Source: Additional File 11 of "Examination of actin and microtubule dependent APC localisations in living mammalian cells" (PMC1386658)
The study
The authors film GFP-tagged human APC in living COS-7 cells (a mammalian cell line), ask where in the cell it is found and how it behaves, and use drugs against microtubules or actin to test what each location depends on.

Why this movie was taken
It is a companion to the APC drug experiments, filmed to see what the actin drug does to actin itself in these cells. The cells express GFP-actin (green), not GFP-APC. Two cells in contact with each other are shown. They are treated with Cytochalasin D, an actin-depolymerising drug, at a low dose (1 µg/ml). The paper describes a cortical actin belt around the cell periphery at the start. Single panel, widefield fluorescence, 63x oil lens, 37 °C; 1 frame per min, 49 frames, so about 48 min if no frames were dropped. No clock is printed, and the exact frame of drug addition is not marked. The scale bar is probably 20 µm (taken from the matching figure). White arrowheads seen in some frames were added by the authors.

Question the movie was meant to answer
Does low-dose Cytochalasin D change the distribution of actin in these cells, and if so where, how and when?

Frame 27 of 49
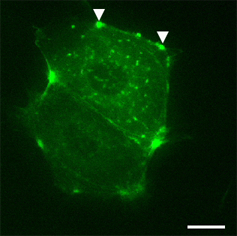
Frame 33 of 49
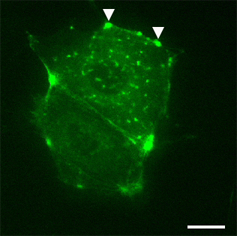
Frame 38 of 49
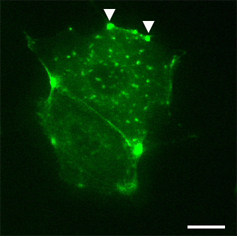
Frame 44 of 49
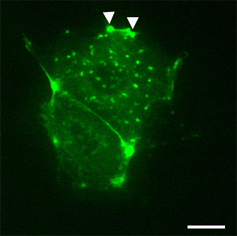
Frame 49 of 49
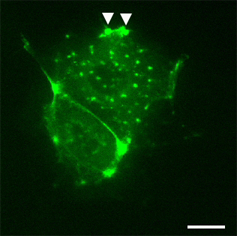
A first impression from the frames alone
One process tip moves outward while the rest of the cell pair contracts. Seen: from about frame 24 the tip of the process beside the withdrawn extension shifts away from the cell body, by roughly 8-10 µm by rough reading against the probable 20 µm bar, and the actin line joining it to the contact end becomes straight and taut. The contact-end focus itself drifts slightly the other way, so stage drift does not explain it. Established: barbed-end capping should oppose actin-driven protrusion. Inference: the tip may be pulled outward by an attachment outside the field or to an unlabelled neighbour, or recoil once the extension stops pulling. Residual protrusion is less likely.

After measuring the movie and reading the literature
One process tip pulled sideways as drugged cells shrink
In one movie of two cells shrinking under a low dose of an actin drug, the tip of one thin process shifts about 11 µm sideways, ending about 5 µm further from the centre of the cell pair, possibly because a faint strand outside the cell pulls on it.

The decisive tests, cutting the strand, measuring force and seeing unlabelled cells, cannot be run on this movie. What follows is one tip, in one movie, without an untreated control.

Seen: while the GFP-actin pair shrinks under low-dose Cytochalasin D, one process tip stays still for 20 frames and then shifts about 11 µm left and down. It is the same structure throughout. Only 4.6 µm of that takes it further from the centre of the pair; the rest is sideways. The nearby contact focus moves inward, which makes the separation look larger. The line between them looks taut, but measurement did not show it.

Stage drift and zoom are excluded, because right-side structures move right while the tip moves left. The behaviour is mixed rather than general: of nine tracked structures, five move outward and four inward, and on the left only the tip moves out. The rod that might have served as debris also moves.

A faint strand, missed by the first reader, joins the tip region to a vertex outside the cell, with another arm to the lower cell. The tip moves roughly along it, 3-18 degrees off, and its fast phase coincides with the emptying of the extension at the top. This fits a corner held between two pulls, one of which fails. I put tether tension at about 60%. Three things count against it: the lower-left process, linked to the same vertex, went inward; the upper-right process was moving outward long before; and the strand is near the noise late on.

Whether the far end is a contracting neighbour or a fixed adhesion is untested. In the companion drug movie, S12, 16 of 19 tracked puncta in the dim neighbour move away from the filmed cell, so neighbours can retreat, but neither of the two other movies opened shows an outward tip. Straightening of the free edge, sliding of material along fibres, and residual protrusion remain possible. The dish is glass, so substrate rebound is not expected.

The source paper describes contraction and contact breakage; Figure 8C-D shows the displaced tip without comment. Eight searches found no report of this event, but they covered only openly licensed titles and abstracts. Cells pulling on each other and cytochalasin-induced contraction are well known (the principle is reviewed in PMC6173117). What is left as new is one unusual tip and its faint strand, of modest interest. Phase contrast in a wider field, with several cells, would decide it.

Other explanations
(a) Recoil onto a fixed adhesion (about 20%, included in the 60% for tether tension, with the neighbour at 40%). For: fast then slow motion, onset with loss of the extension. Against: drift of 0.2 µm/min continues to frame 49. Not separated from a neighbour by these data.
(b) Straightening of the free edge after the extension lets go, with the contractile line and cell shape setting the new tip position (about 15%). For: over half of the motion is sideways, not radial. Against: the tip still gains 4.6 µm from the centroid.
(c) Sliding of bright material along existing fibres (about 10%). For: right beads lie on thin fibres. Against: the hook keeps its shape for some 30 frames.
(d) Residual actin protrusion (about 10%). For: low drug dose; not excluded without a membrane marker. Against: the tip narrows and no spreading edge is seen.
(e) Drift, zoom, focus or a different structure (about 5%): checks speak against.

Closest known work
Nearest opened: PMC1386658, same movie and drug, inward contraction and contact breakage; left as new is one tip that moves the other way, with a faint strand attached.
PMC4847871 (opened passages): cytochalasin B, cortical actin to patches, rounding, later finger-like protrusions; no outward pull of a tip in the passages read.
PMC6173117 (opened passages): review of pulling and contraction at cell-cell contacts; the general principle.
PMC13370384 (opened passages): contractility and contact rupture under stretch; no tethered tips in the passages read.
PMC5379206 (abstract opening only): HGF and forces pulling neighbours apart; not opened.
PMC11900186 (abstract opening only): tension in retraction fibres; not opened.

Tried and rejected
Rod as fixed debris: it moves. Uniform zoom. Neighbours in averaged background: none seen, only faint strands. Tautness by edge sag: no trend. Per-row strand detection: weak, SNR mostly 1-4; whole-line contrast used instead, with lines placed by eye. Claim that all outward movements begin together near frame 24: rejected, the upper-right process starts by frame 6-12. Claim that edge remnants in general move outward: narrowed to 5 of 9. Automatic position of the right vertex focus: unreliable because the threshold jumps between structures, so not counted. The area fall, 7294 to 5731 µm2 over frames 20-49, depends on threshold and glow and shows only that the pair shrinks.

